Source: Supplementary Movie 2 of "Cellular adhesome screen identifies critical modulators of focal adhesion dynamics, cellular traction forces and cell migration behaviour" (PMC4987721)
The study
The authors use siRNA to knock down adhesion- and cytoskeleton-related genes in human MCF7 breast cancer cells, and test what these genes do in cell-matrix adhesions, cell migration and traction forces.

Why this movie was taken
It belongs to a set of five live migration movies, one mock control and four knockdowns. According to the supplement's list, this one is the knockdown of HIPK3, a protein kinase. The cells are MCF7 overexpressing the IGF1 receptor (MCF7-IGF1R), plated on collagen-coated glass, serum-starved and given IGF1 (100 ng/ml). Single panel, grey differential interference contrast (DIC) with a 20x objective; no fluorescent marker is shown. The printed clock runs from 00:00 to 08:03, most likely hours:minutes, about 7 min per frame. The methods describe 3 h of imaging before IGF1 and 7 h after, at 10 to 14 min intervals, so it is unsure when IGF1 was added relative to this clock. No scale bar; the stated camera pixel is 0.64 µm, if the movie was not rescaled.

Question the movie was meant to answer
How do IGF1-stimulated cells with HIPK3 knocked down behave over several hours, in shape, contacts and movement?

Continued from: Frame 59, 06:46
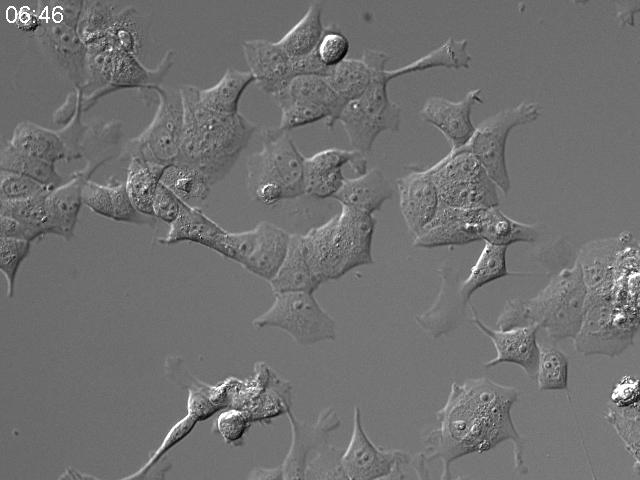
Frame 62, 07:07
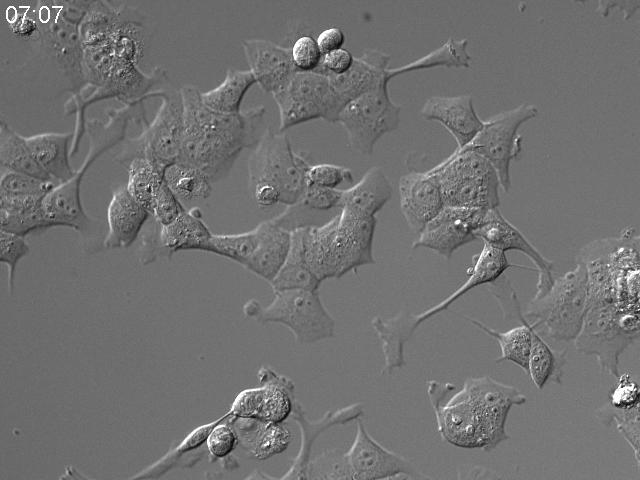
The upper island's sphere has divided: it was still one cell at 06:53, and two smaller round cells replace it by 07:00. It had therefore rounded for mitosis and completed cytokinesis after a little over 2 h, so HIPK3 knockdown did not block division here either. That is slightly longer than the slowest of five mock-control divisions, about 2 h, and longer than the other four, about 50 to 60 min; one cell cannot show a delay. Beside it, the flat cell with the upward point balled up by 06:53; mitotic entry is likely, though sudden loss of grip would look similar.

The bridge made by the earlier division failed. Between 06:53 and 07:00 the two daughters, still pressed together, lost the left group, then swung down as one body against the chain behind a faint new lamella.

The right-hand cluster's broad sheet condensed into a long stalk with a spread tip, while another cell's arm now reaches the large island. By contrast, the lower-left group lost its upward process between 06:53 and 07:00 and contracted into rounded lobes, probably through actomyosin tension outlasting matrix grip.

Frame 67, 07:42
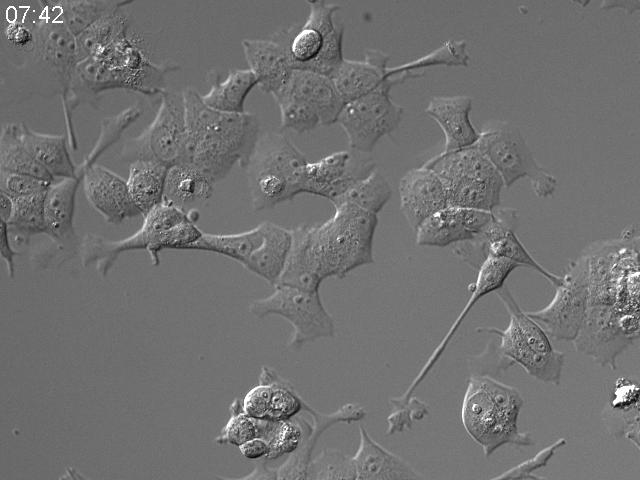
The upper island's daughters have returned to the epithelium. Still round at 07:14, they began flattening by 07:21 and now lie spread beside the remaining sphere, with a process pointing away from the island. Post-mitotic spreading thus survives HIPK3 knockdown here too. The sphere, round for about 50 min, has not divided, so mitotic entry remains likely but unproven.

The failed bridge is re-forming: the earlier daughter pair withdrew its lower lamella, drew up against the chain and now touches the left group's arm again. The chain cell below filled its faint sheet into a long arm with a splayed tip.

Elsewhere contraction wins. The lower-left group's long arm shortened gradually, then between 07:28 and 07:35 recoiled into beads, and its cells are now compact, as if the last distal adhesions failed. The right-hand cluster's lower cell keeps its stalk, but the stalk has thinned and straightened while the broad foot shrank to a small ruffle, much as the outermost cell's arm did before its 04:19 recoil. Detachment has not yet occurred. In the lower right, the compact cell has spread tightly along the stellate cell, which now has a process to the right-hand cluster, so this partnership has lasted.

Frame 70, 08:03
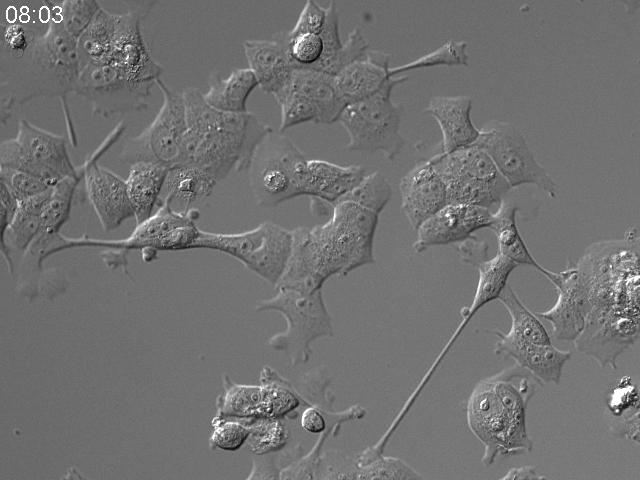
The cells end the movie by converting long protrusions into contacts, so the detachment I expected in the right-hand cluster did not happen. Its lower cell's small foot elongated, met the lower-edge cell around 07:56, and by 08:03 the stalk was a thin, straight thread ending there. Continued protrusion probably moved the anchorage outward while actomyosin tension kept the stalk taut; a cadherin junction is not visible. Likewise, the central chain's lower cell pushed its splayed left tip to the left group, its arm narrowing as contact formed.

The lower-left group is recovering once more: its rounded upper cells flatten and put out spikes. A small sphere appears beside it between 07:56 and 08:03, probably displaced from the group, though its origin is unclear. Elsewhere, the lower-right process at the field edge recoils. The upper island's sphere, round for about 70 min, shows no clear division.

Protrusion, contraction and contact formation thus persist after HIPK3 knockdown. Most cells here end in flat, cohesive islands, whereas many in the mock control end as narrow spindles and thick clumps, but one field of each cannot tie this to HIPK3.

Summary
MCF7 cells move by pushing out thin, probably Rac-driven lamellae, gripping collagen through integrin adhesions, and contracting with actomyosin, while junctions hold neighbours together. Here the cells first lost broad lamellae to concave margins and stalks (00:28). They then repeatedly spread faint sheets, filled them with cytoplasm and drew them into arms, which either joined a neighbour or lost grip and recoiled, often within one frame interval. The right-hand cluster's outermost cell tried to leave three times and was pulled back each time (02:13, 04:19, 05:43–06:04). The lower-left group collapsed and recovered repeatedly. Partners changed often, with a bridge to the large island forming by 02:41 and no longer visible by 05:43. Two rounded cells divided, one by 06:25 and one by 07:00, and their daughters respread within about 20 min or began to. By 08:03, long arms linked formerly separate groups. DIC shows none of these molecules, so the mechanism is inferred.

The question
The movie answers the question partly. Shape is unstable, switching among flat, spindle, stellate and rounded forms (00:00, 02:13, 04:19). Contacts persist within groups but turn over between them (02:41, 03:23, 05:43, 08:03). Movement is mostly redirected protrusion and recoil, and the islands stay in place, although some bodies advance (01:45, 03:09, 04:47–04:54). HIPK3-depleted cells therefore still protrude, contract, adhere and divide, provided the knockdown worked, which the movie cannot confirm.

The mock-control movie starts the same way: flat cells contract within the first half hour, perhaps a response to IGF1 added near clock zero. It then goes further, into long spindles joined by thin processes. The share of the field with steep DIC relief, a rough index of thick, contracted cells, rose from 2.1 to 4.1% by 00:42 here and then levelled off, but from 2.0 to 8.4% by 02:13 in the control. The other three knockdown movies also rose less than the control. HIPK3-depleted cells may thus stay flatter and more cohesive, but with one field each, different densities and different illumination, this cannot be assigned to HIPK3.

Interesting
Rounding before division lasted about 90 min in the left cell (04:54–06:25) and 133 min in the upper-island cell (04:47–07:00). Five mock-control divisions took 49 to 119 min, most about an hour. The ranges overlap, so a mitotic delay is only a guess, and detachment before mitotic entry would look alike. Histone-labelled chromosomes timed in many control and knockdown cells, with rescue, would test it.

Arm recoil was not reliably announced by the tip. The tip shrank before one recoil (03:51–04:19), was still ruffling just before another (05:43), and one stalk with a shrunken foot made contact instead (07:42–08:03). Load on the adhesions may therefore matter more than visible ruffling; confidence is low. Paxillin imaging with traction microscopy, and local Rac inhibition, would test it.

The lower-left group recovered from successive collapses (01:17–01:45, 02:13–02:41, 03:30–03:51). This may be a contractility cycle, but it is one group with possibly dying members, so confidence is low. A RhoA biosensor, a death marker and mild ROCK inhibition across many groups would test it.

